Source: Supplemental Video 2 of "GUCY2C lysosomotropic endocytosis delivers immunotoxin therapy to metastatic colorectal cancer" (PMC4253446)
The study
The authors examine where the receptor guanylyl cyclase C (GUCY2C) is located in mouse intestinal and colorectal cancer cells and how it behaves there, using monoclonal antibodies to its extracellular domain, and ask whether it could be a target for antibody-toxin conjugates.

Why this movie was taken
It follows antibody-labelled GUCY2C over time in living cells. The cells are CT26 mouse colorectal cancer cells, which lack their own GUCY2C, engineered to express mouse GUCY2C (CT26.GUCY2C). Green is the GUCY2C antibody MS20, which neither activates the receptor nor blocks its activation; red is LysoTracker Red (lysosomes); blue is Hoechst (nuclei). Yellow means green and red overlap. Cells were labelled for 2 h at 4°C, a temperature used to prevent endocytosis, then warmed to room temperature over 70 min during time-lapse confocal imaging. The movie opens on a single view and ends with two views side by side, labelled t = 0 min, 4°C (left) and t = 70 min, 27°C (right). The frame interval and scale are not given.

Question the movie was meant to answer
Does the distribution of antibody-labelled GUCY2C change after warming, and how does it relate to the lysosome marker over time?

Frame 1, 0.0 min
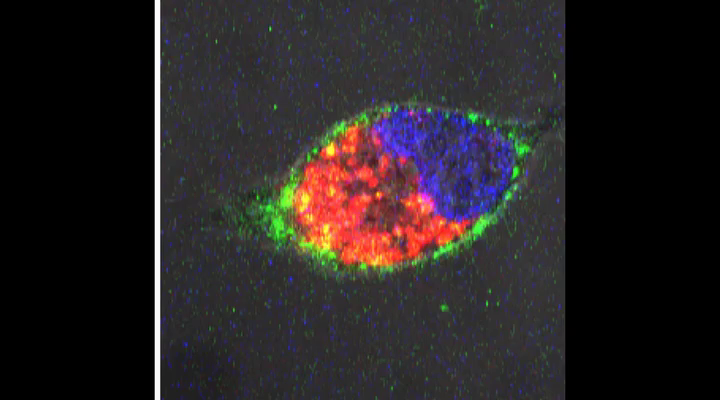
This CT26 carcinoma cell carries mouse GUCY2C, a transmembrane receptor that in intestinal epithelium binds guanylin and uroguanylin outside the cell and makes cGMP inside. MS20 binds the extracellular domain without activating it, so its signal tracks the receptors that were exposed on the surface during labelling, not newly made ones. In cells generally, surface receptors are taken up by endocytosis, then recycled or passed through endosomes to acidic lysosomes, the compartment LysoTracker accumulates in. Cold suppresses this uptake; warming will test whether antibody-bound GUCY2C moves inward without agonist, which matters for delivering a toxin.

At the start, the receptor is mainly at the plasma membrane: MS20 outlines the cell as a discontinuous rim of puncta and patches, densest at the tapered ends where the cell extends processes. The patches may be receptor clusters, membrane folds or cross-linking by the bivalent antibody. Acidic organelles crowd the cytoplasm on one side of the eccentric nucleus, and most show little MS20. Some overlap already exists, chiefly in organelles just beneath the membrane. That could be slight uptake before or during imaging, or rim and lysosome signals blurring together, so later overlap must be judged against this baseline.

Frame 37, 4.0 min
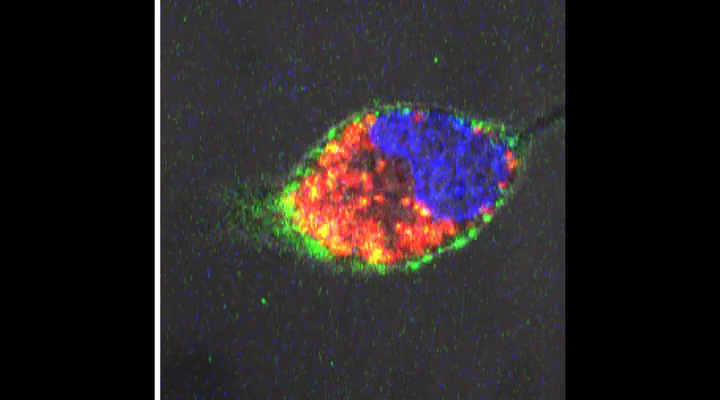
The cell appears to have begun taking up antibody-bound GUCY2C, although much of the receptor is still at the surface. MS20 overlap, at first mostly just under the membrane, now reaches many puncta deeper in the acidic cluster, including some beside the nucleus. It builds gradually, most clearly from about 2 min, while the rim remains patchy and strong at the broader tapered end. No agonist was added, so this would fit constitutive endocytosis, perhaps helped by antibody cross-linking.

Delivery to mature lysosomes within minutes would be fast for a cell still warming. Some overlapping organelles are probably acidified endosomes, which LysoTracker also stains, or carry antibody taken up before imaging.

Acidic organelles also appear along the far side of the nucleus, some beside MS20 puncta. They may have moved there, but the nuclear stain has brightened too, so a small focus shift could have brought them into view and altered some of the overlap.

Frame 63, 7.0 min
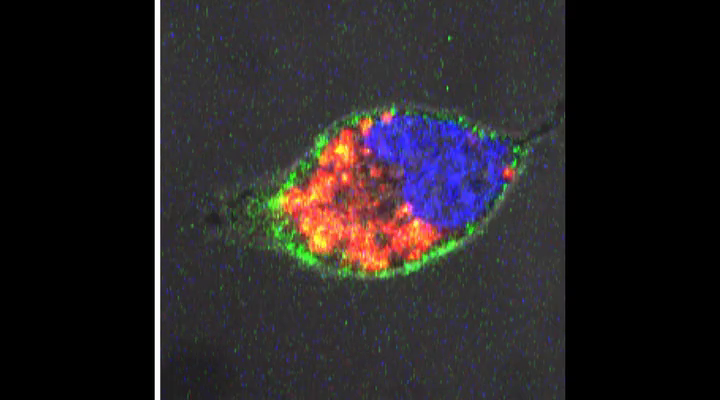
The cell still holds much of its antibody-bound GUCY2C at the surface, while a second pool sits among the acidic organelles. After the early gain, MS20 inside the cell stays level from 4 to 7 min, so uptake looks slow and partial, as expected while membrane traffic is still recovering from the cold. MS20 still lines the membrane, strongly along the underside and beside the broader tapered end, so no wholesale clearance has occurred. Overlap persists well inside the acidic cluster, while overlap at the tapered edge is less prominent. Receptor may be passing from peripheral to deeper endosomes, but no single punctum can be followed inward.

The acidic organelles stay crowded in one cluster and thin out toward the nuclear indentation, without a clear sign of fusion. Those along the far side of the nucleus come and go, falling from about five or six to two by 7 min, as small organelles moving through a thin optical section would.

The weaker haze and newly visible dark spot at the tapered process suggest a changed focal plane, so receptor loss there cannot be assumed.

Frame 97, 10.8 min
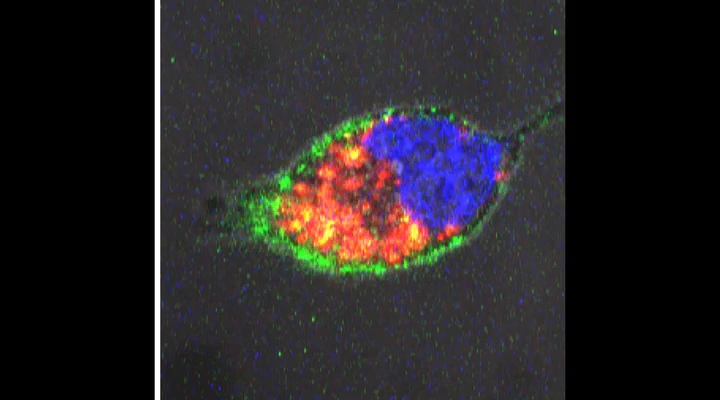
The cell keeps antibody-bound GUCY2C in two pools, with overlap deep in the acidic cluster persisting and becoming more punctate while the surface pool remains large. Bright MS20-positive foci now stand out toward the tapered side and beside the lower edge of the nucleus. Receptor is probably concentrating in a subset of late endosomes or lysosomes, as many neighbouring organelles still show little MS20. MS20 inside the cell is about a tenth brighter than at 7 min, but the rim brightens almost as much, so a net increase in uptake is not clear.

MS20 still lines the underside and is strong again at the tapered end, so its earlier weakness there was not lasting receptor loss.

Acidic organelles appear from about 9.5 min in the previously sparse zone beside the nucleus, several with little MS20, and a few return along its far side. They may have moved along microtubules or entered the focal plane.

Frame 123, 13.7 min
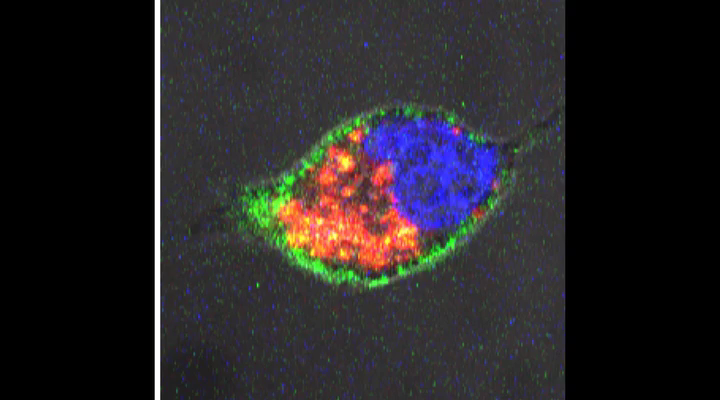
The cell is probably redistributing antibody-bound GUCY2C within its acidic compartment, while a large surface pool remains. MS20 overlap is less confined to a few bright foci in the lower cluster, and the organelles nearer the upper membrane carry somewhat more of it, yet total MS20 inside the cell stays level over these three minutes. Cargo exchange between endosomes and lysosomes, or movement of loaded organelles, could produce this without new uptake. LysoTracker has also dimmed by about a fifth since the start, probably by bleaching or dye loss, which lets the same MS20 stand out more. Organelles beside the nucleus still show less MS20.

The acidic organelles are also regrouping. From about 12 min, the lower cluster becomes denser, the upper organelles stand apart as rounded bodies, and those beneath the nucleus's lower edge withdraw or leave the focal plane. A clearer gap now separates much of the cluster from the underside membrane, so the deep overlap there is hard to attribute to rim blur. The underside also bulges slightly and the thin process fades, so shape or focus changes may contribute. MS20 still lines nearly the whole membrane, so net surface loss is not evident.

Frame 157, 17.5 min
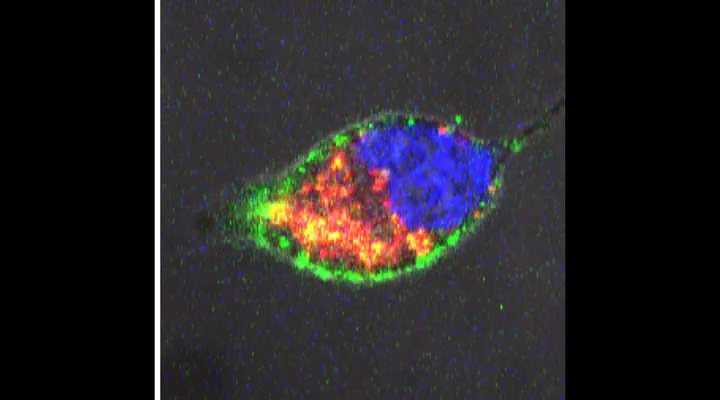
The cell appears to be sending more antibody-bound GUCY2C into its acidic compartment. From about 15.6 min, MS20 overlap strengthens across the lower acidic cluster, resolving by 17.5 min into bright foci separated by organelles with less MS20. This supports uneven loading of late endosomes or lysosomes, whether by new uptake or by fusion of carriers already inside.

At the tapered end, acidic organelles now meet the dense MS20 cap in a strongly overlapping patch, faint at 16.8 min. Receptor may be entering acidic endosomes there, but much of this patch could be organelles lying against labelled membrane. MS20 puncta with little LysoTracker also sit just inside the nearby rim, perhaps early endosomes that are not yet acidic, or membrane folds.

The upper rim has become sparser and more punctate, while the underside stays strongly labelled. Clustering or local uptake could explain this, but the dark spot has reappeared at the process, as at 7 min, so a focus shift may exaggerate the last changes.

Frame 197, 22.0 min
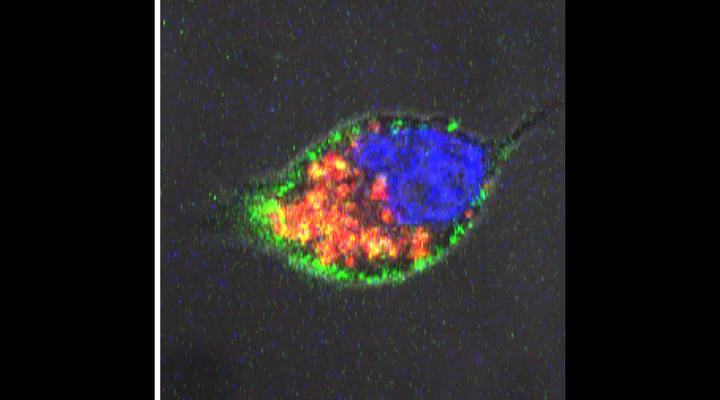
The cell now carries antibody-bound GUCY2C through more of its acidic compartment, while its surface pool begins to look thinner. From about 19.7 min, the organelles near the upper membrane gain MS20 overlap, and by 22 min moderate overlap extends through most of the cluster, with fewer dominant foci than at 17.5 min. Exchange of cargo between late endosomes and lysosomes would even out loading this way, with or without new uptake. One acidic organelle against the nucleus stays almost free of MS20 throughout, so access is still not uniform.

The underside, until now the strongest stretch of membrane, gradually changes from a thick band to a thinner, more broken row of puncta. Together with persistent internal MS20, this fits net internalization, but bleaching or focus drift could also weaken the rim. The tapered end keeps its dense MS20 cap and some overlap where organelles meet it, so much receptor remains outside the acidic compartment. The cluster loosens again into rounded bodies by 22 min, indicating reversible regrouping rather than lasting fusion.

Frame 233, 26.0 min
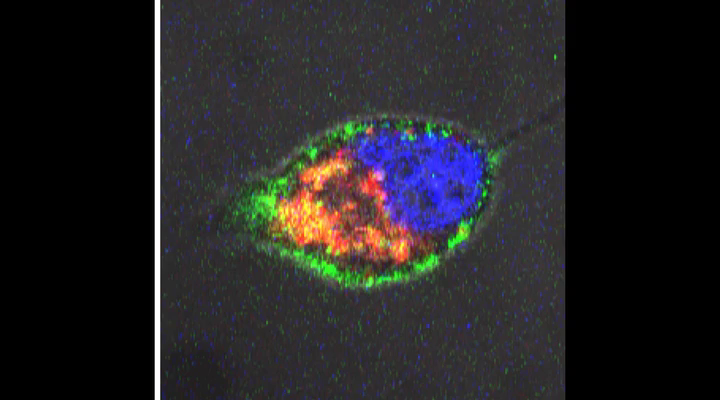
The cell is regrouping its MS20-positive acidic compartment around a juxtanuclear zone, with no clear net transfer of receptor from the surface. From about 23.3 min a gap beside the nuclear indentation widens, and by 26 min the organelles form a ring around it, with MS20 overlap broad on the tapered side and least against the nucleus. The zone may hold the centrosome and Golgi, which often sit there and exclude lysosomes, but neither is labelled. The nuclear profile also extends lower, so a different optical section could reveal the gap. The zone contains little MS20, giving no sign of a large receptor pool there.

The underside is again a thick, nearly continuous MS20 band, so its thinning at 22 min was not lasting receptor loss. The dense cap at the tapered end now overlaps less with acidic organelles, suggesting that much of the earlier overlap there was contact or blur at the membrane. Overlap deeper in the ring persists, clear of the rim, and still supports an internal receptor pool.

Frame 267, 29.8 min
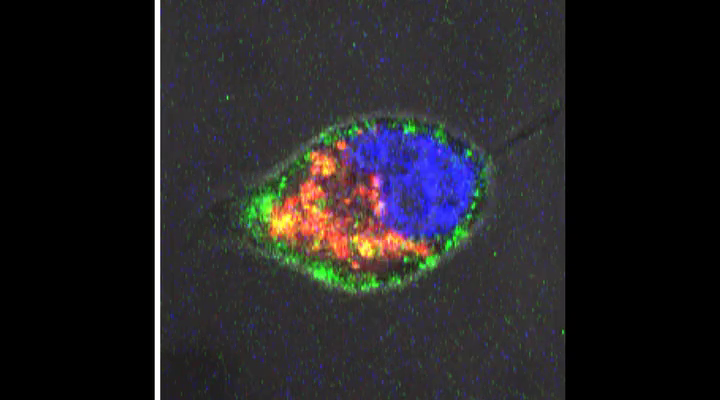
The cell keeps antibody-bound GUCY2C in a selective part of its acidic compartment, while the receptor left at the surface becomes more clustered. From about 27.3 min the underside band breaks into clumps and looser puncta, some lying slightly inside the outline by 28.6 min. These could be receptor gathering at uptake sites or in early endosomes that are not yet acidic, but folds or an obliquely cut membrane would look similar, and this stretch has thinned and recovered before.

MS20 overlap inside, broad at 26 min, is concentrated by 29.8 min in foci near the tapered end and along the lower cluster. Organelles against the nucleus still carry little, so cargo has not evened out as I suggested at 22 min.

The juxtanuclear zone persists, which makes a real organelle-poor region more likely than a brief focus effect. Around it the ring loosens: upper organelles separate into rounded bodies, and others extend beneath the nucleus from about 27.9 min, probably through microtubule transport.

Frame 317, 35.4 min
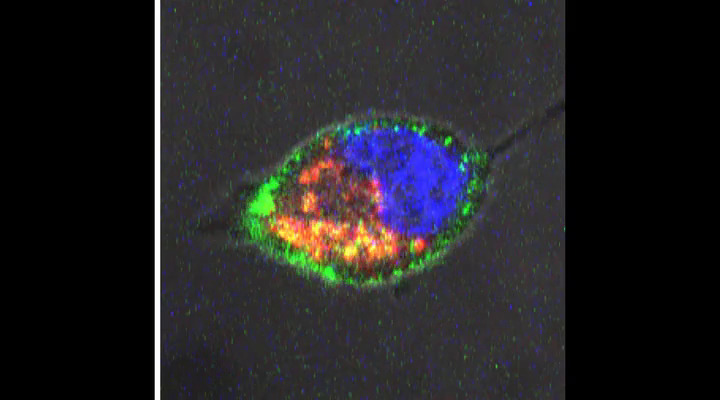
The cell is reorganizing its surface receptor: the stretch of membrane below the nucleus loses antibody-bound GUCY2C while the tapered end gains it. The underside band weakens by roughly a third between 30 and 35.4 min, and from about 31.7 min receptor gathers at the tapered end into a compact, intense clump. MS20 inside the cell does not rise to match, so movement along the membrane, such as capping of antibody-cross-linked receptor, is at least as likely as uptake. Part of the underside signal also spreads into a broader, dimmer band, as an obliquely cut membrane would, and both processes sharpen, so a focal shift may exaggerate the loss. The clump shows little LysoTracker and by 35.4 min is separated from the nearest acidic organelles, so it is more likely clustered surface receptor or folded membrane than lysosomal cargo.

Inside, MS20 concentrates in the lower acidic cluster, most clearly from about 32.6 min. Crowding of already loaded organelles probably explains much of this: the cluster compacts into a dense band while the organelles above it thin to a sparse arc, enlarging the organelle-poor juxtanuclear zone. Those against the nucleus still show little MS20.

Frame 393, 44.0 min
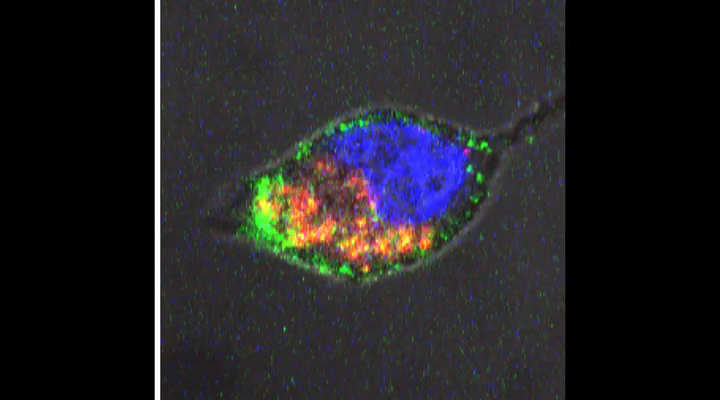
The cell keeps its densest receptor pool as a cap at the tapered end and brings acidic organelles up against it. The compact MS20 clump there opens into a broad crescent by about 38.4 min, so its tight clustering was reversible, but the receptor stays at that end. Organelles then extend toward the cap, and by about 43–44 min they abut it with clear overlap along its inner face. Receptor may be entering acidic endosomes, but similar overlap faded after 17.5 min, so contact or blur remains likely.

MS20 deeper inside persists at an unchanged level, but the dense lower cluster of 35.4 min loosens into two groups. The rounded organelle beneath the nucleus, long low in MS20, sits among more overlapping neighbours by 44 min and may be acquiring cargo. The juxtanuclear zone remains, narrowed from the tapered side. LysoTracker has lost about half its starting signal by now while MS20 has not, so yellowing alone does not show delivery.

The underside below the nucleus weakens further and stays sparse from about 37 min; nearer the tapered end its large clumps last until about 41 min. Internalization or shift toward the cap would fit. The outline and thin process also change from about 43 min, and the labelled edge on the nuclear side now sits well inside the transmitted-light outline, so a different optical section contributes.

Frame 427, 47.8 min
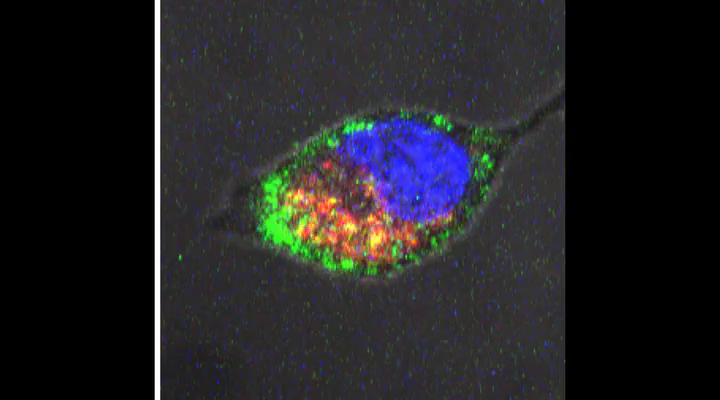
The cell breaks its internal pool of antibody-bound GUCY2C into smaller units, with the amount inside little changed. From about 45.9 min, overlap resolves into many small foci across the lower cluster, and by 47.8 min some lie along the nuclear indentation, well away from the rim. Late endosomes are probably sharing cargo with lysosomes, or loaded organelles are moving inward; new uptake could add to either. The juxtanuclear zone shrinks as organelles close in, and those beneath the nucleus thin out, so regrouping or a slightly different optical section may contribute.

The dense cap at the tapered end loses most of the overlap along its inner face by 46.6 min while staying intense, again favouring contact or blur over wholesale entry into acidic endosomes. MS20 clumps return from 44.6 min along the lower membrane nearer the tapered end, but the stretch below the nucleus stays weak, so its loss is proving lasting. A large surface pool remains, now weighted toward the tapered end.

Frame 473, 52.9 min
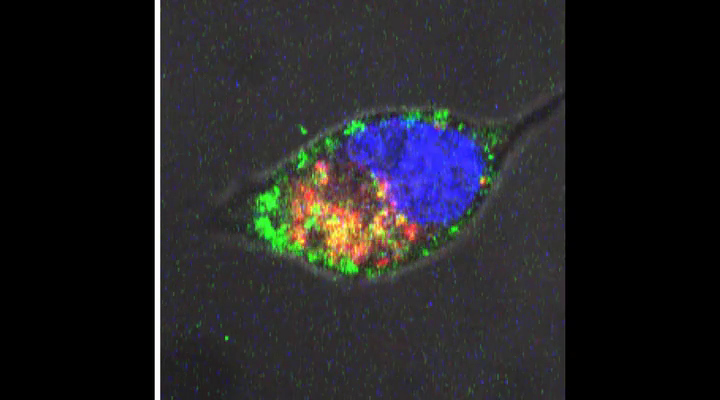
The cell now holds antibody-bound GUCY2C broadly across the middle of its lower acidic cluster, the strongest sign in this stretch that the internal pool is being maintained or growing. From about 50.4 min, separate MS20 foci give way to wide overlap there, which persists to 52.9 min well inside the rim. Loaded late endosomes and lysosomes are probably crowding or exchanging cargo, with new uptake possibly adding to it. Distinct MS20 puncta with little LysoTracker also sit among these organelles from about 51.3 min and could be carriers not yet acidic. Loading stays uneven, as some rounded organelles at the cluster's nuclear side carry little MS20.

Acidic organelles beneath the nucleus draw back toward the cluster after 49.5 min, and the juxtanuclear zone remains.

The tapered cap, dense until 50.4 min, becomes patchier without dimming overall. The rim below the nucleus, weak since about 37 min, is down to scattered puncta by 52.9 min. Receptor lost from that stretch may have been internalized or moved along the membrane, although the nuclear profile has also shifted.

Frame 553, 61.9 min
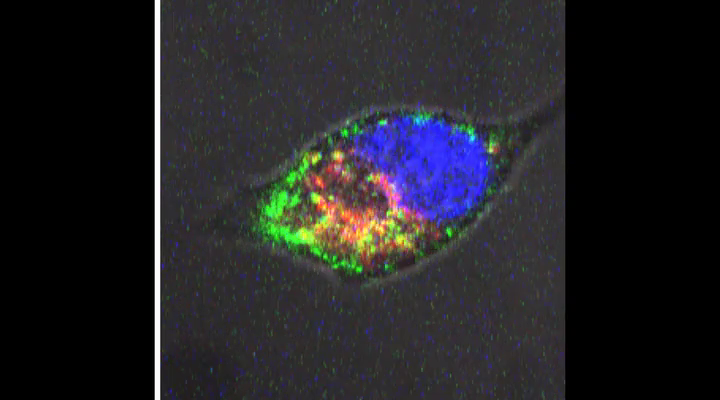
The cell now distributes antibody-bound GUCY2C around most of its acidic compartment, while still keeping a large surface pool. The broad overlap of 52.9 min breaks into many small MS20 foci by about 57 min, then persists through the lower cluster and among the organelles near the upper membrane. This fits receptor being held in numerous late endosomes and lysosomes, with exchange between them, rather than a steady rise in uptake.

Acidic organelles outline the juxtanuclear zone more sharply from 58.9 min, including a row along the nuclear indentation that carries some MS20. That row's persistence supports lasting access to organelles near the nucleus, though loading there remains modest.

MS20 puncta with little LysoTracker lie between the tapered cap and the cluster, most clearly from 57.4 min; they may be early endosomes or membrane folds. By 61.9 min the cap loosens and MS20 extends inward from it. Uptake would fit, but the outline and process change in the same frame, so shape or focus may contribute.

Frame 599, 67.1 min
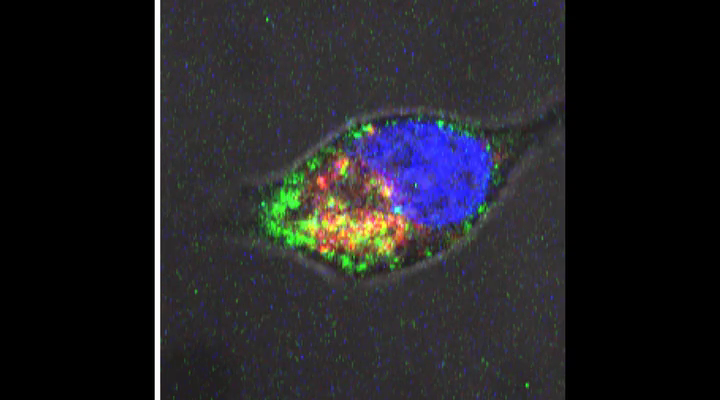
The cell now holds antibody-bound GUCY2C throughout most of its acidic compartment, well beyond the limited, mostly peripheral overlap at the start. From about 63.6 min, bright MS20-positive foci build on the tapered side of the lower cluster. By 65.4 min they spread across it, and they persist to 67.1 min as the cluster compacts into a band. MS20 inside is now more than twice as bright as at 0 min, but most of that gain came in the first 18 min. The latest brightening comes as the visible interior shrinks, without more total signal inside, so crowding of already loaded late endosomes and lysosomes explains it better than fresh delivery.

Acidic organelles beneath the nucleus largely withdraw or leave the focal plane after 63.6 min. The row along the nuclear indentation breaks into separate bodies, several with MS20, so receptor access there is retained. The juxtanuclear zone narrows, then reopens by 67.1 min.

The tapered cap remains a loose group of MS20 puncta with little LysoTracker, and the rim, down to about 70% of its starting signal, persists in patches. Lysosomal delivery therefore appears partial, although LysoTracker alone cannot separate lysosomes from acidic endosomes.

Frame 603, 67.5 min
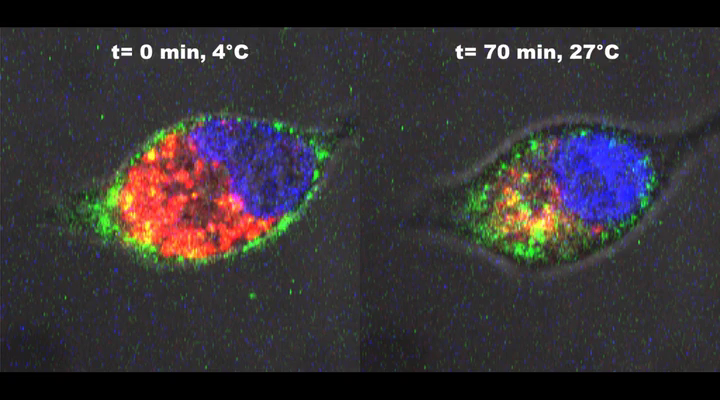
Over 70 min of warming, the cell has redistributed antibody-bound GUCY2C from a mainly surface pool to one shared between the surface and the acidic compartment. At t = 0, 4°C, MS20 forms a nearly continuous rim around densely packed acidic organelles, with overlap mostly near the edge. At t = 70 min, 27°C, the rim is thinner and more broken, and MS20 foci lie throughout the cluster, many overlapping LysoTracker and some close to the nucleus. MS20 inside is about 2.5 times brighter while total MS20 has not risen, so receptor has moved rather than the signal growing. With no agonist added, this supports constitutive endocytosis toward late endosomes and lysosomes, possibly aided by antibody cross-linking. MS20 puncta outside LysoTracker show that delivery remains partial.

LysoTracker keeps only about 30% of its starting signal, the end of a decline that ran through the whole recording. Bleaching or dye loss is likeliest, though partial loss of acidity could contribute. Its dimming lets MS20 stand out, so wider yellow overlap overstates new delivery; the deep MS20 foci are stronger evidence. The 70 min section is also smaller than the preceding views, so focus differs, and one cell without a cold-held control cannot give an uptake rate.

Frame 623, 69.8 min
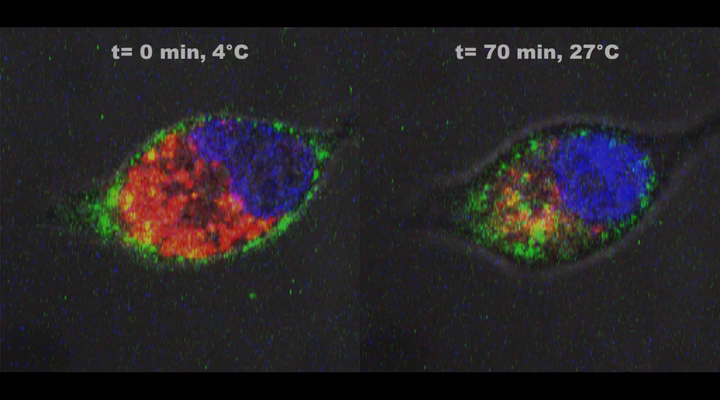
The cell shows no further change here: both views are the same stills held for comparison, and the final dimming affects every marker and the labels together, so it is a fade-out rather than loss of receptor or acidity.

The held t = 0 view does refine the baseline. A few small MS20-positive foci already lie deep in the acidic cluster, and an organelle-poor area already sits beside the nuclear indentation, so the juxtanuclear zone I noted from 23 min was not newly formed. It probably reflects lasting cell organization, such as a centrosome–Golgi region, though neither is labelled.

By 70 min, many more MS20 foci fill the cytoplasm, which still favours net inward movement of antibody-bound GUCY2C, some of it into acidic compartments. The nucleus is rounder and brighter and the transmitted-light outline differs, so the two optical sections may not match. Receptor near the edge could therefore be at the membrane or in endosomes just beneath it.

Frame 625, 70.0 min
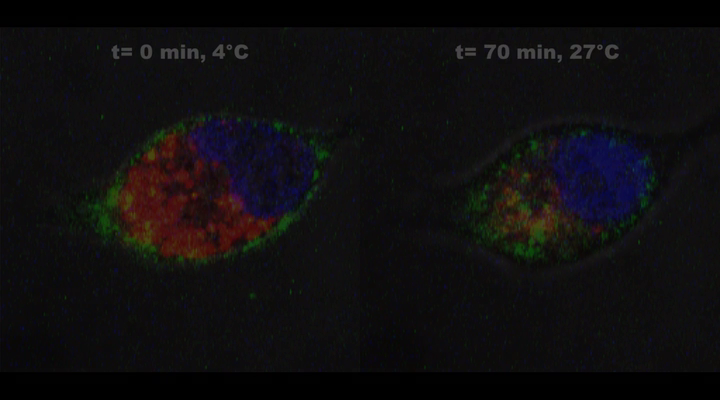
The cell shows no new behaviour here: the t = 0 and t = 70 min views keep the same MS20, LysoTracker and nuclear patterns as they fade together with their labels, so the dimming says nothing about receptor loss or lysosomal acidity.

The comparison still supports partial inward movement of antibody-bound GUCY2C without added agonist, from a mainly surface pool to one shared with the cytoplasm, where some MS20 foci overlap LysoTracker. Slow constitutive endocytosis is the likeliest cause, perhaps with help from antibody cross-linking. This would suit delivery of an antibody-toxin conjugate, but the movie does not show whether the receptor is degraded or recycled, or whether a toxin would be released.

